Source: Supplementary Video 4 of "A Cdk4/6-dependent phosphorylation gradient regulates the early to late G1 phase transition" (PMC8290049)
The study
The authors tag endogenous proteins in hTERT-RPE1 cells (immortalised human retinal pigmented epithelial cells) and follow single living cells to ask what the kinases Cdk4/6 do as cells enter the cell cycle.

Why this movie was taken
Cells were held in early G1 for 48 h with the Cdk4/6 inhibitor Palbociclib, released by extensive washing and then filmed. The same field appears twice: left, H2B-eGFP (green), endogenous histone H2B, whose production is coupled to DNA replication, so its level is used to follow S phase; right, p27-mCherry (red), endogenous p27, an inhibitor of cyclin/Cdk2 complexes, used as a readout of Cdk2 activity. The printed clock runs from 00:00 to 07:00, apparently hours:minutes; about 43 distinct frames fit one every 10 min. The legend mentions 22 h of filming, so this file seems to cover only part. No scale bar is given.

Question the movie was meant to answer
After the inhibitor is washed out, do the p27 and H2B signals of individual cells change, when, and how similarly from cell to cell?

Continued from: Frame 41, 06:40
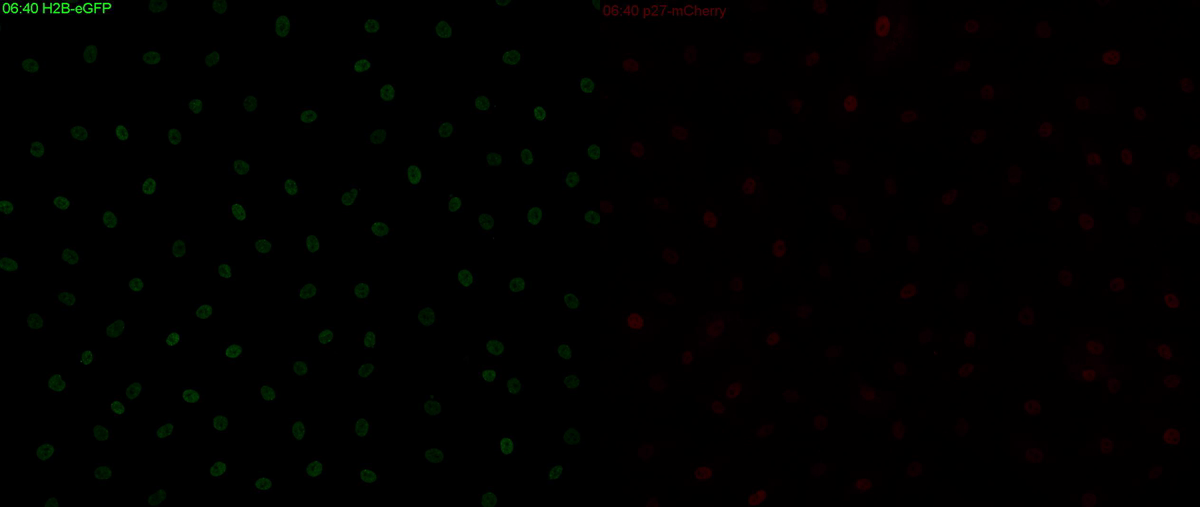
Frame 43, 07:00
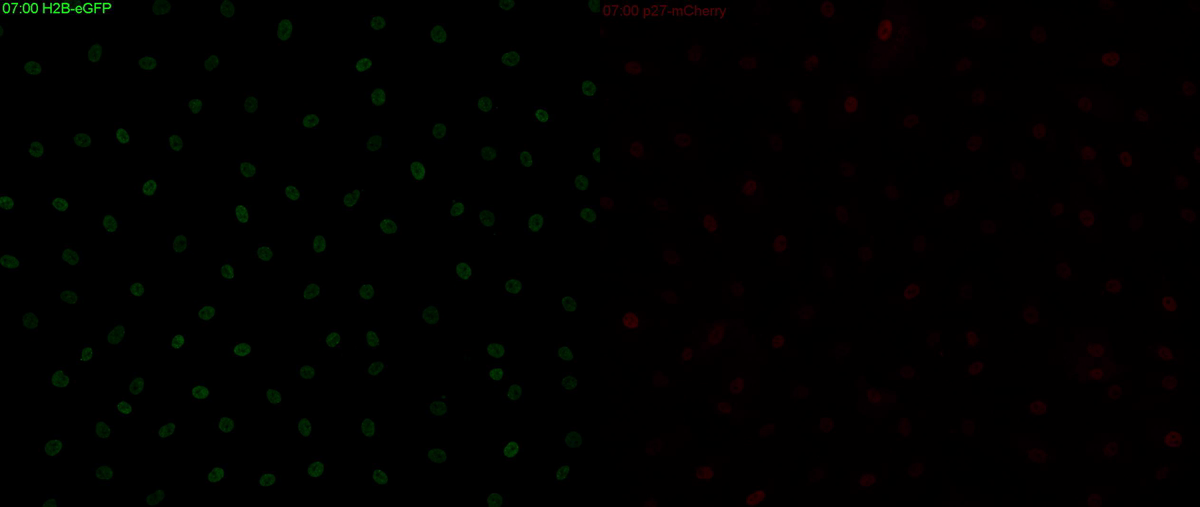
The cells reach seven hours on clearly different schedules. The typical nucleus now holds a little over half of its original p27. Nearly half have lost more than half of it relative to holders, while about one in five remains close to its starting level. In these last 20 minutes the fall continues modestly, so it has not finished.

H2B separates the same cells: nuclei that have lost most p27 carry about 30% more H2B on average, some more than 50%, whereas p27 holders stay flat. This pairing is what G1 exit should look like if Cdk2 activation removes p27 and then promotes replication and histone synthesis. The holders in the same field also rule out bleaching or focus as the main cause of the p27 loss. The delay was shared for about three and a half hours, but the exit is individual. The step that holds some cells back, perhaps slow Rb phosphorylation or cyclin E accumulation, is not reported here.

None condenses its chromosomes. The small H2B-positive dot still travels with its large, dim nucleus, which slightly favours a micronucleus over loose debris.

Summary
After washout, restored Cdk4/6 activity is expected to phosphorylate Rb and allow cyclin E/A production; Cdk2 then promotes p27 destruction, and H2B production follows DNA replication. The cells first share a delay: each keeps its own p27 level, high or low, and flat H2B for about three and a half hours. Small dips in that time affect both reporters together and recover, so they are focus or illumination.

From about 03:30–04:00 individual cells start to lose p27, gradually and at different rates. By 07:00 the typical nucleus is near 55% of its plateau, some are near 30%, and about one in five is undiminished. H2B first clearly exceeds its earlier level in a handful of cells near 05:30 and in over a third by 07:00, mainly those that have lost p27. Holders in the same field keep both reporters flat, so bleaching cannot be the main cause. No cell divides in these seven hours.

The file continues to 23:50. p27 becomes very low in most nuclei by about 10–12 h, and H2B rises to about two and a half times its starting signal in responding cells by 12–14 h. The first clear chromosome condensation is at about 14:10, many cells divide from about 16 h, and dim p27 begins to return after about 20 h in a field now full of small daughter nuclei.

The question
Yes, both signals change, in the expected order but not in unison. Among 40 well-isolated cells that went on to make H2B, p27 fell by a fifth at a median of about 05:50 (mostly 04:40–07:30), and H2B rose by a fifth at about 06:50 (mostly 05:35–08:30). p27 moved first in 32 of 40, typically by about an hour, although the exact lag depends on the thresholds. p27 halved at a median of about 07:50. Across the field, the more p27 a cell had lost by 07:00, the more H2B it had gained, whereas its starting p27 predicted little.

Ten of 50 isolated cells showed little H2B gain by 12–14 h, and most of them kept much of their p27. A small fraction of RPE1 cells failing to leave G1 has been reported after longer Cdk4/6 inhibition (PMC8922273). The movie does not report Cdk2, Rb or Skp2 directly, so Cdk2-driven destruction is an inference from p27, and it has no arm without release or with Cdk2 blocked.

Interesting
1. A small H2B-positive dot accompanies one large nucleus through all seven hours, probably a micronucleus. That cell keeps its p27 and gains no H2B through 12 h, so it may be arrested, perhaps by p53/p21; this is a guess from one cell. Lamin, γH2AX and p21 staining would test it.

2. One large nucleus stays pale in both reporters, with steady p27 and H2B through at least 12 h. It was p27-poor from the start yet does not enter S phase visibly, so low p27 alone is not enough. Its size suggests an overgrown cell that has failed to re-enter; the cause is a guess. EdU and cell-volume measurements would test it.

3. A persistently lobed nucleus loses p27 much like its neighbours but gains little H2B by 12 h. Its Cdk2 may have risen without efficient replication, or histone output may be weak. Confidence is low from one cell; EdU and DNA content would distinguish these.

